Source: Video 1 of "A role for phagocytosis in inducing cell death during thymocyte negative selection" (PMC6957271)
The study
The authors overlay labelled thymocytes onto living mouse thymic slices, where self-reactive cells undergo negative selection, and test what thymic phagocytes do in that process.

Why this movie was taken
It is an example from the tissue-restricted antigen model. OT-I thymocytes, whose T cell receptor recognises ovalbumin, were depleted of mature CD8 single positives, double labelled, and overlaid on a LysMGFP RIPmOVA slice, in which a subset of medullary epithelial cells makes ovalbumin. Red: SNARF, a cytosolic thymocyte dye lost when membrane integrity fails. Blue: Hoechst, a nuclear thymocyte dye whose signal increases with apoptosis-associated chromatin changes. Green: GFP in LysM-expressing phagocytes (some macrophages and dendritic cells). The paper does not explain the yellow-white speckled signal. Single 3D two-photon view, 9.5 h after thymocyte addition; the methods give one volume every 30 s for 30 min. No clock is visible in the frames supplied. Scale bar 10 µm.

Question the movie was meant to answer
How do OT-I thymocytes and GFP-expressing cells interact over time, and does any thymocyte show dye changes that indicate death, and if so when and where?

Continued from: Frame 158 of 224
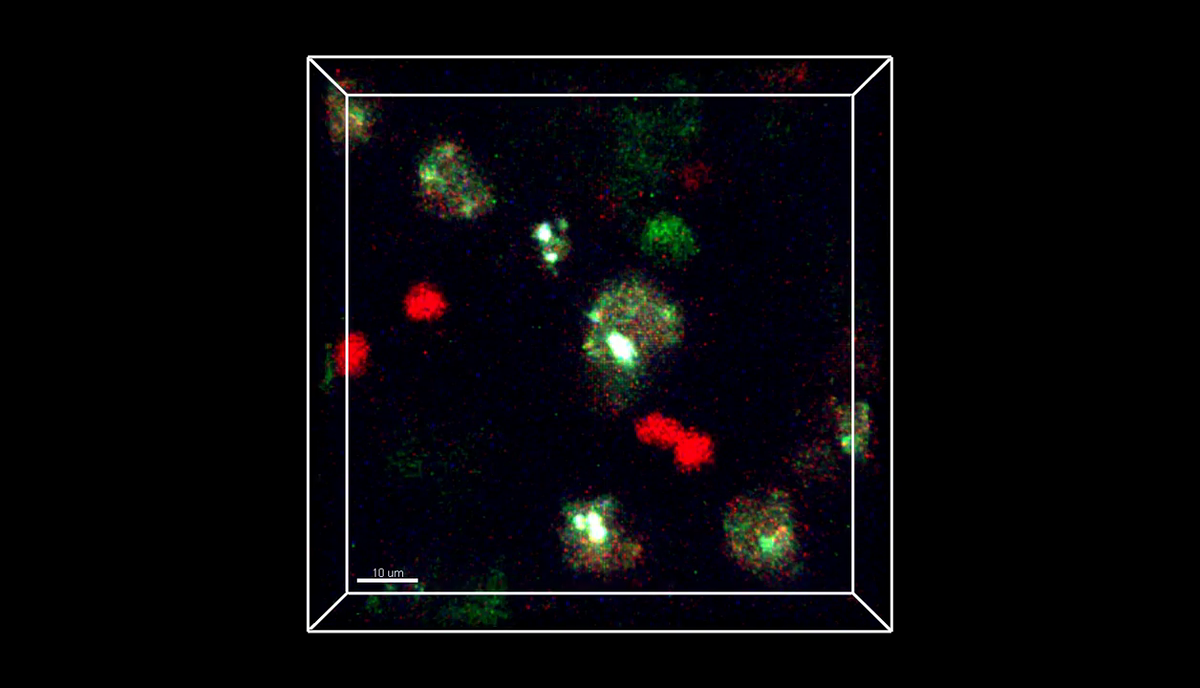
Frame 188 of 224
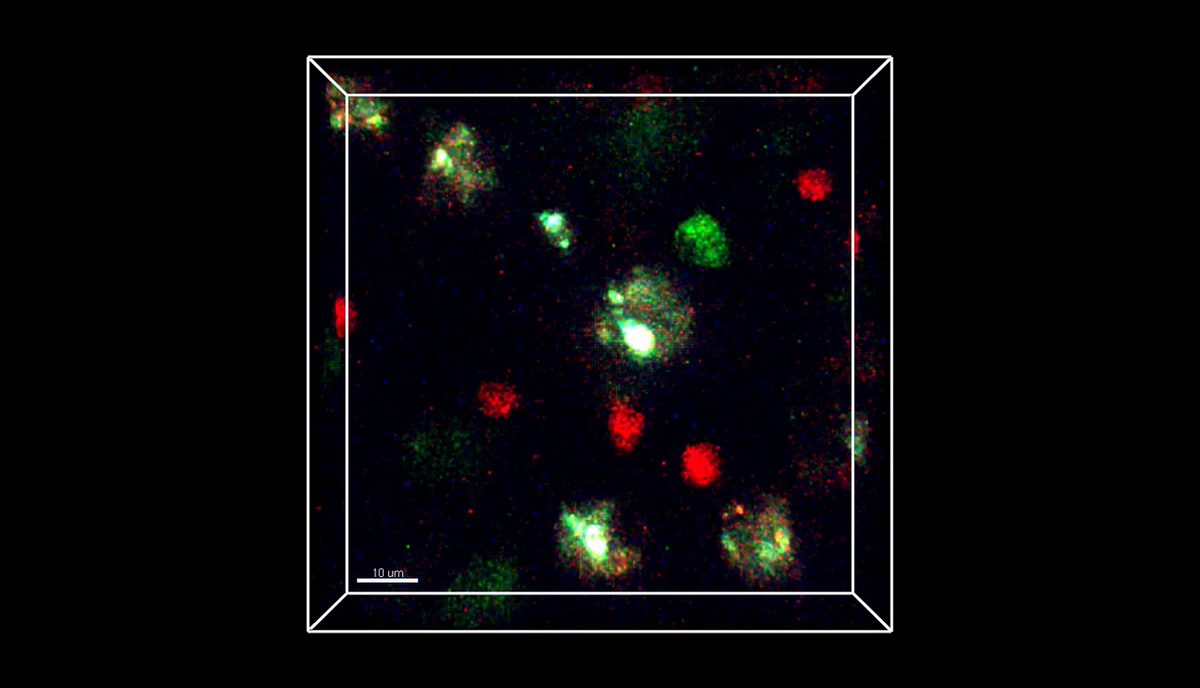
The central phagocyte keeps its probable corpse, with no further visible step in its death or digestion. Strong SNARF does not return to the hollow, and the near-white body moves about 3 µm along with the phagocyte. The body alternates between round and oval, so the oval seen around frame 155 was probably turning or flexible packing rather than progressive squeezing. Its signal still spans all channels, leaving condensed nucleus and granule unresolved. The phagocyte itself rounds up as its faint lower lobe fades, probably by retracting.

Free thymocytes continue searching. The scanning pair disperses to nearly 30 µm, one cell covering about 20 µm, so their meetings were transient. The two cells near the phagocyte touch again, then part to about 14 µm. The nearer one elongates toward the phagocyte, but a gap remains, so no capture is shown. Another SNARF-positive thymocyte enters the field. The compact GFP-positive cell moves about 6 µm and regains its GFP, supporting the view that its dimming reflected depth.

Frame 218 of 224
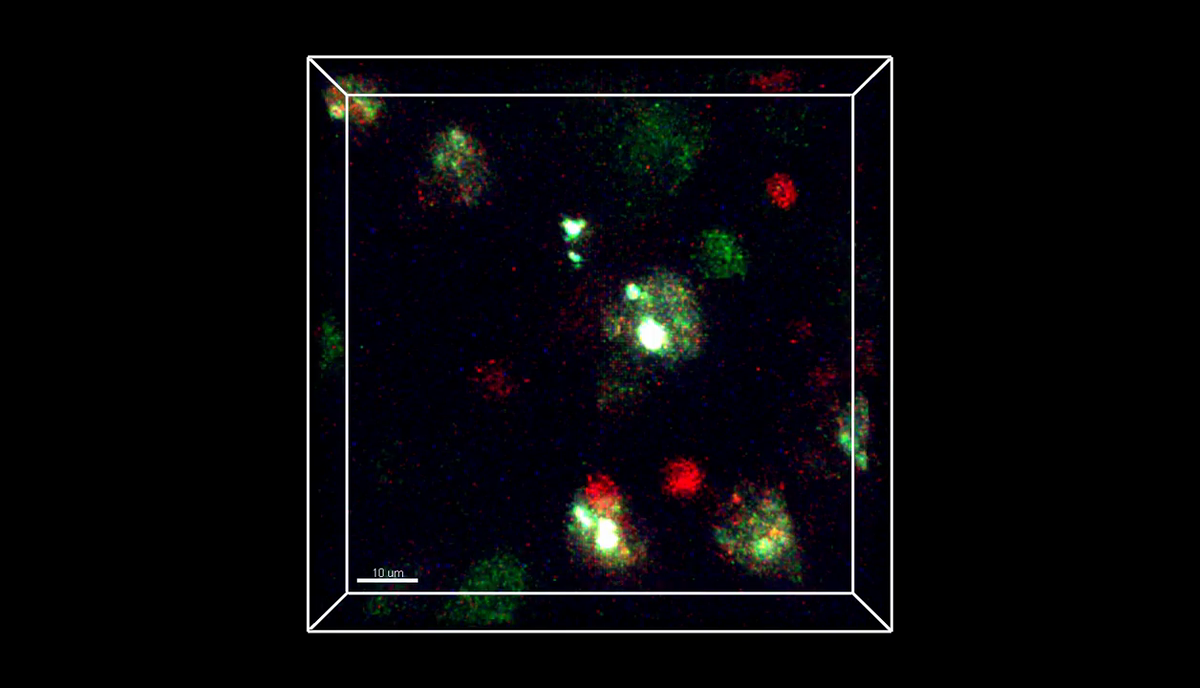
The central phagocyte keeps its probable corpse while a living thymocyte moves from its edge to another phagocyte. That thymocyte first approaches the central phagocyte's faint lower lobe, rounds up and appears to touch it around frames 198–203. It then elongates and turns away, crossing about 9 µm between frames 213 and 218 to overlap the upper edge of the next speckled phagocyte. It keeps its SNARF and shows no clear Hoechst rise, so the first contact neither arrested nor killed it. The new overlap is too recent to tell adhesion from passing in depth.

In the central phagocyte's hollow, strong SNARF is still absent and the near-white body persists, so death with lasting membrane failure remains the best reading, without proof of chromatin condensation. The faint lower lobe spreads again by frame 218, so its earlier fading was not permanent retraction; it probably extends and withdraws, or shifts in depth.

Two other thymocytes dim without Hoechst gain, probably by moving in depth.

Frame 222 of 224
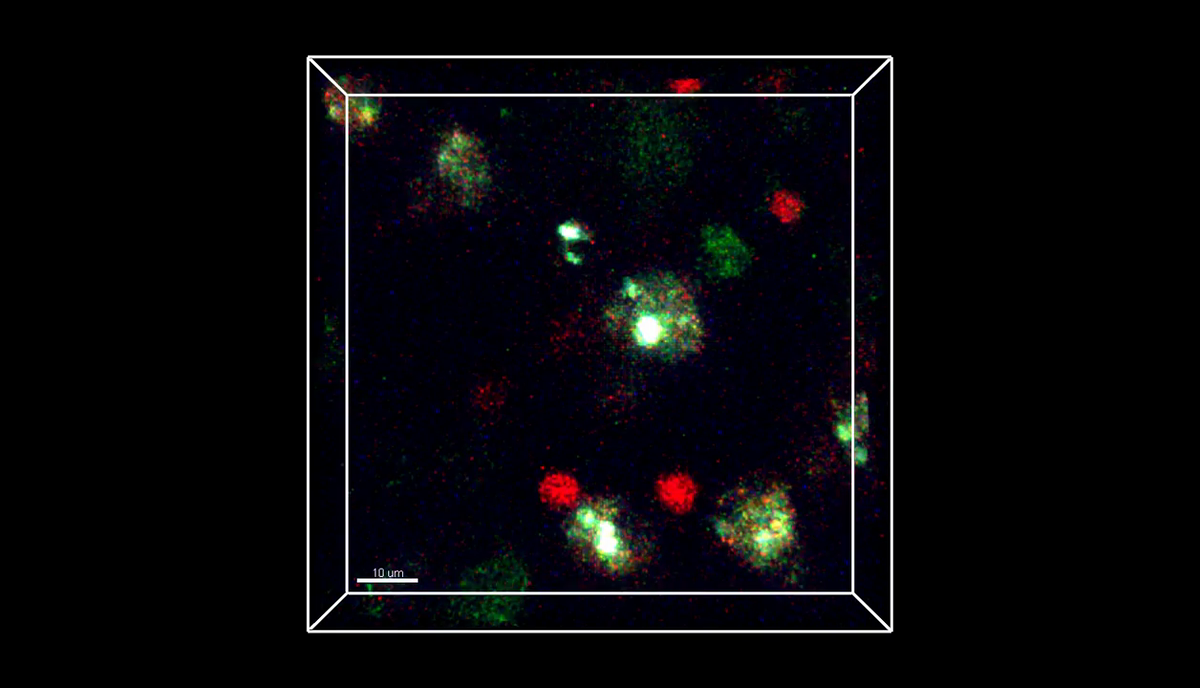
The thymocyte that had just met the second speckled phagocyte is already leaving, so that contact was a brief scan rather than an arrest or capture. After frame 219 it slides about 7 µm across the phagocyte's upper side and by frame 222 sits round at its edge, just touching. Its SNARF is bright and its Hoechst does not visibly rise, so its membrane is intact. The part-overlap with the phagocyte was therefore probably passage above or below it, not engulfment. Other bright thymocytes shift 2–3 µm, and one more appears at the border of the field.

The central phagocyte keeps the near-white body, and strong SNARF is still missing from its hollow. Its faint lower lobe fades again, leaving only weak SNARF, which fits extension and withdrawal or movement in depth. Near the end of the movie, one thymocyte has probably died on or inside a phagocyte: it lost its SNARF for good between roughly frames 64 and 87, as the Hoechst-channel signal at the same spot rose. How much of that signal is Hoechst remains unproven.

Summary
In the medulla, OT-I thymocytes search for ovalbumin made by rare epithelial cells, while phagocytes patrol and clear the dying. The 224 frames show 60 distinct volumes, matching one every 30 s for 30 min, so each frame is about 8 s. Most thymocytes stay motile, meeting each other and phagocytes briefly and leaving with SNARF intact. One near the central phagocyte's edge moves to a second phagocyte around frame 218 (29 min) and leaves within about a minute.

One thymocyte behaves differently. It is already against, or partly inside, the central speckled phagocyte at frame 1 and stays there with clear SNARF for more than 8 min, through frame 65. Until about frame 50 its nucleus shows a Hoechst patch much stronger than in scanning thymocytes. Both dyes dim around frame 53; SNARF then drains away between about frames 64 and 87 (8.5–11.5 min) and does not return. A near-white body emerges there from frame 75, brightens abruptly in the Hoechst channel between frames 87 and 90 (about 12 min), and stays to the end, moving with the phagocyte. The phagocyte therefore probably carries a corpse.

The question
The movie largely answers it. Most interactions are transient contacts without dye change. One thymocyte is held by the central phagocyte while still SNARF-positive (frames 1–65), then loses SNARF as the Hoechst-channel signal at the same spot rises (frames 64–90). That opposite change is the accepted sign of thymocyte death in slices (PMC3660248), and bleaching or depth alone would not produce it: free thymocytes keep SNARF, and only one of the two signals comes back. The study's second example shows the same order, a SNARF-positive thymocyte at a speckled cell fading and a near-white body then brightening there, which makes a stray granule less likely. The body is bright in all channels, however, so a specific Hoechst rise is not proven. The order suggests that the phagocyte held the cell before it died. In an earlier slice study with a ubiquitous antigen, all 31 tracked deaths occurred in close contact with or inside a LysM-GFP cell, 2–56 min after first contact (PMC3660248). Here the start of contact was missed and engulfment cannot be timed. The holder's GFP-channel signal is a little stronger, relative to its SNARF-channel signal, than in most other speckled cells, which hints at GFP without proving it. One event cannot show that the phagocyte caused the death.

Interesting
1. SNARF is also pH-sensitive: SNARF-1 emission shifts to shorter wavelengths in acid (PMC5564471). Its loss could therefore partly reflect phagosome acidification, and a dye shift might contribute to the near-white body. This is a guess. Separating SNARF's two emission bands, adding a pH-insensitive cytosolic dye, or blocking acidification with bafilomycin would test it.

2. A granule cluster joined to a neighbouring speckled phagocyte by a neck at frame 1 is apart from it by about frame 75 and drifts away through frame 222. The phagocyte may be shedding or passing on material. The separation is fairly certain in this view, but speckled cells fade throughout, so a thin tether could be invisible, and the cluster could be a second cell's process. A membrane label with higher resolution would decide.

3. Thymocytes with the same receptor fare differently: one is held, while others touch phagocytes and leave. Ovalbumin display may vary between phagocytes, or the held cell may already have been triggered elsewhere; its unusually bright Hoechst patch from frame 1 would fit that, but only as a guess. The contrast is clear, but the cause is unknown and only one cell was held. Calcium imaging before contact, with ovalbumin-free slices as controls, would test this.

